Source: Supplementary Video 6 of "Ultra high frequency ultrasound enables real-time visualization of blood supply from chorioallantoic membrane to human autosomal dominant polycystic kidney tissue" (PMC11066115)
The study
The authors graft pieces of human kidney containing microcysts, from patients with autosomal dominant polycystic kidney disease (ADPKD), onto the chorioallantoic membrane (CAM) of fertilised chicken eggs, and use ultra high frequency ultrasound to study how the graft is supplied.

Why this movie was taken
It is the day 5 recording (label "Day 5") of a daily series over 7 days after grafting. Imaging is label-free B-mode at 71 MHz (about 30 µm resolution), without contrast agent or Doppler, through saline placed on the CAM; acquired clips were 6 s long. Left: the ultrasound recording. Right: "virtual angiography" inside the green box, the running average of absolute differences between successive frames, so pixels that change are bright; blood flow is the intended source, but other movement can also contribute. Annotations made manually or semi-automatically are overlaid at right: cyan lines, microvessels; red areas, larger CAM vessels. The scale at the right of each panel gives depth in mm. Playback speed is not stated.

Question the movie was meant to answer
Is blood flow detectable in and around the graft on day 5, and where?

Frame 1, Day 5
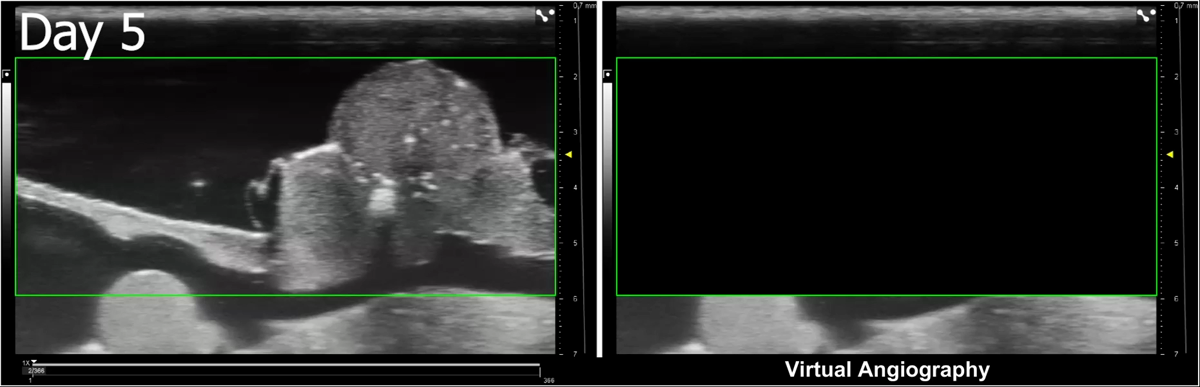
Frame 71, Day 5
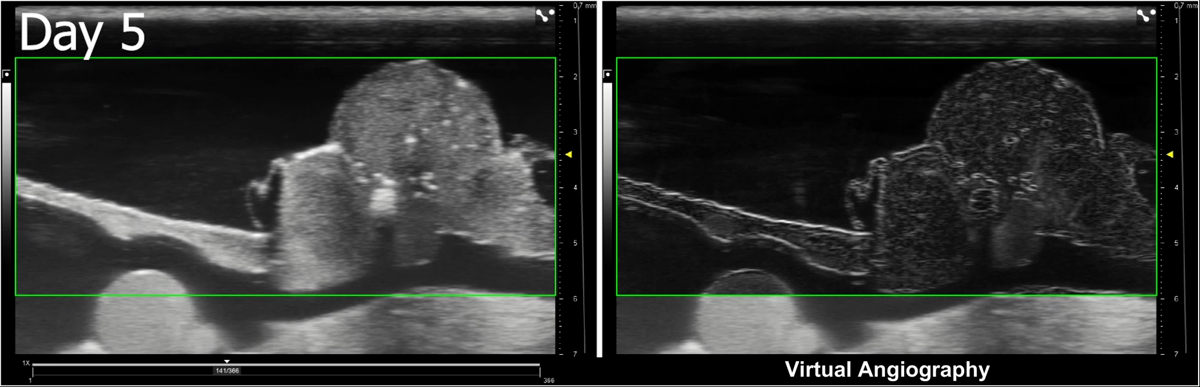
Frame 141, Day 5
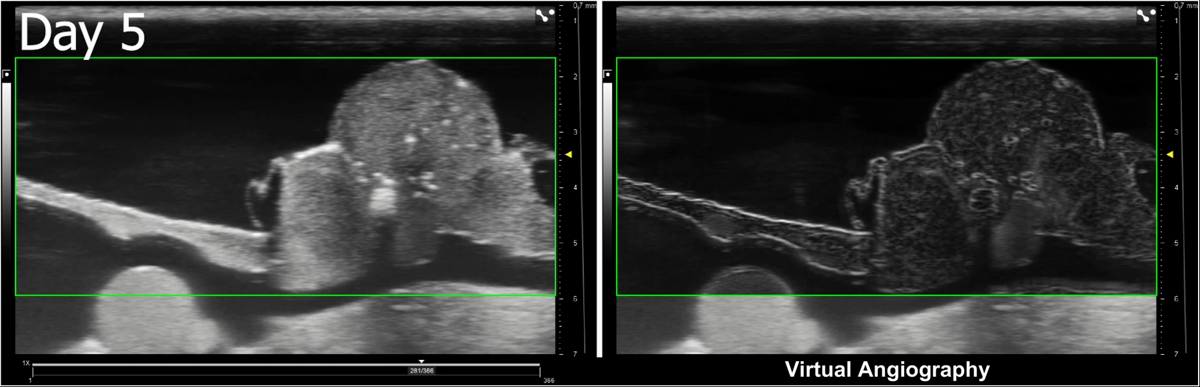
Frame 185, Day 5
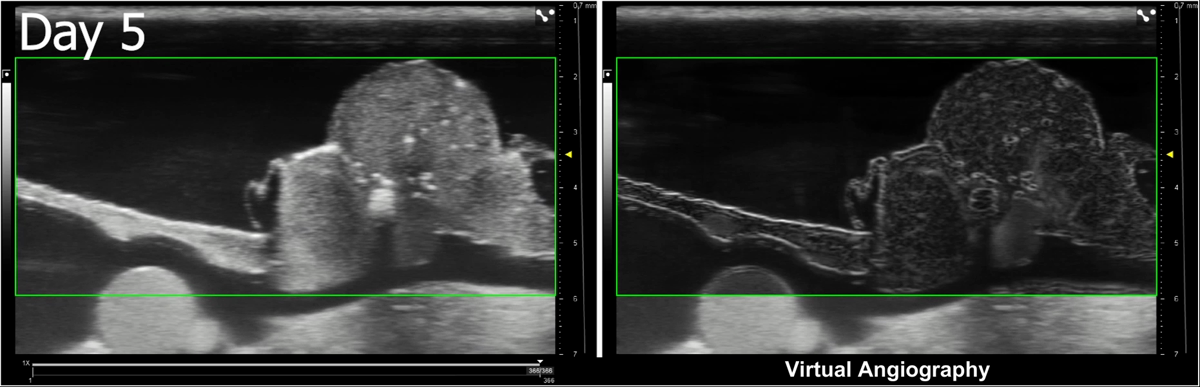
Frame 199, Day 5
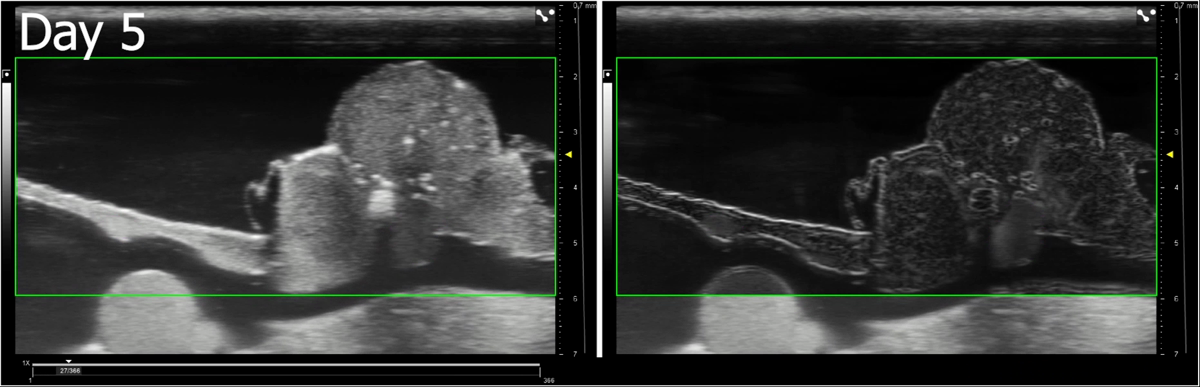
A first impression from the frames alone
The band of non-repeating echo change lies shallower than the large vessel, leans off the beam axis and is broader than a capillary. Seen in frames: the haze appears in the first pass before any annotation, persists, leans slightly and bends, and looks roughly 0.2-0.3 mm wide by eye. Established: false echo change caused by overlying flow or by flickering shadow trails deeper than its source and parallel to the beam. Inference: the large vessel cannot easily project a signal upward, so local motion in the lower graft is more likely. The width suggests a small plexus or a vessel of resolvable size whose blood is as bright as stroma, not one capillary. If it lies in human tissue, chick blood has crossed the graft border by day 5.

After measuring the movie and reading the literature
Blood-flow band climbing into day-5 kidney graft
In one recording of one graft, a bent band about a quarter of a millimetre wide keeps flickering like flowing blood after heartbeat motion is removed; it runs from the large egg-membrane vessel into the base of the graft, where the authors had already drawn a vessel.

Is the haze above the large membrane vessel on day 5 blood, or a trick of motion and shadow? For this one band in one clip, the echo behaves like blood, and the authors had already drawn a vessel there. Three tests that would settle it are missing: Doppler or contrast, a second imaging plane, and species-specific staining on day 5.

What is seen. The band is visible from frame 16 to 184. I rebuilt it from the raw ultrasound after removing rigid motion and the heartbeat. Static tissue moved by the measured motion predicts a baseline: all 6 tissue regions reach 1.2-1.4 times it, the band and the large vessel both 3.7 times. In the dome about four-fifths of the fluctuation is heartbeat; in the band 70-84% is not. The band exceeds dome background on 12 of 12 rows. It leans about 27 degrees, then about 18 the other way, and its fluctuations lose vertical correlation within 0.1 mm, which a shadow trail would not. It is 0.22-0.40 mm wide on 9 of 9 rows below the tip. Its echo is similar to or darker than its surroundings, with no lumen.

What speaks against a simple open vessel. No pattern travels along the band. Its speckle decorrelates only partly, less than the lumen's, and about 30% of upper-limb variance is heartbeat-locked. Blood mixed with static tissue, as in a plexus or a thick slice, fits as well as one feeder.

Other movies. The authors' in-graft paths show the same signal in 3 of 5 opened (days 3 and 6, weakly day 4); day 7 fails through motion, and the 12 h movie shows none in a different view. Those paths were drawn from the same kind of difference image, so agreement is not independent.

In print. Fig. 3 Day 5 and this movie trace the vessel within 6 pixels on 10 of 10 rows. The text reports microvessels penetrating the cystic tissue, and shows chick red cells in human vessels at 12 h; the group saw such cells after a week. Feeding arterioles penetrating CAM tumours were imaged without contrast in 2019.

What is inferred. That the change is flow is strongly supported but indirect. That it is a single vessel, and that it lies in human tissue, is untested: the graft border is unmarked. The width is the only addition; one day-3 vessel is narrower (0.11-0.13 mm), but day 6 is also broad and slices differ, so no growth is claimed. The first reader's geometry is right; the vessel is already in the paper.

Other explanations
1) Heartbeat or tissue-motion residue: about 4%. Against: 6 of 6 tissue ROIs stay at 1.2-1.4x surrogate. For: about 30% of upper-limb variance is heartbeat-locked. Registration was global, so local shear is only partly excluded; a local +/-1.5 px search still left the band decorrelated.
2) Shadow or flicker trail: about 3%. Against: two opposite leans; vertical correlation 0.23 at 2 px, about 0 at 6 px; nothing above dome noise at y=120; shallower than the vessel. For: depth blocks in the upper limb correlated 0.36-0.67 before heartbeat removal; afterwards a pixelwise test, not the same block test, shows none.
3) Slice-thickness blur of a vessel beside the plane, explaining width or apparent entry into the dome: about 20%, not excluded.
4) CAM sleeve grown around the graft, not human tissue: about 20%, not excluded.
5) Compression or display artefact: about 1%; band recovered from the raw panel.
(3 and 4 are alternatives about location and size, and still involve real flow.)

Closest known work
Nearest: PMC11066115 (source, opened): same vessel drawn in Fig. 3 Day 5 and Video 6. Left as new: only a width and a motion/shadow control.
PMC9330914 (opened): same group's ADPKD-on-CAM model; nucleated chick erythrocytes in human tissue after one week, including human CD31+ vessels; no ultrasound flow in passages read.
PMC6426859 (opened): contrast-free high-frequency ultrasound of CAM Renca (mouse) tumours; B-mode flow attributed to nucleated red cells; feeding arterioles penetrate the core. Different graft; SVD clutter filter.
PMC9277080 (opened): CAM vessels enter mouse embryonic kidney explants; optical.

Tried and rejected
Flow direction: space-time peak at zero displacement, so none claimed; about half the acquired frames are missing (counter to 366 over 184 frames). Shadow hint from depth blocks before heartbeat removal, not supported by the pixelwise test after it. First width pass on registered frame differences was noisier (FWHM 0.13-0.49 mm, y=138-192) than the heartbeat-free pass. NCC maps unreliable near bright reflectors and in dark fluid. Day 7 failed through motion; the day-6 row-maximum trace hit the box edge and was not used. Correction to the first draft: the movie I called day 1 is Video 1, 12 h.

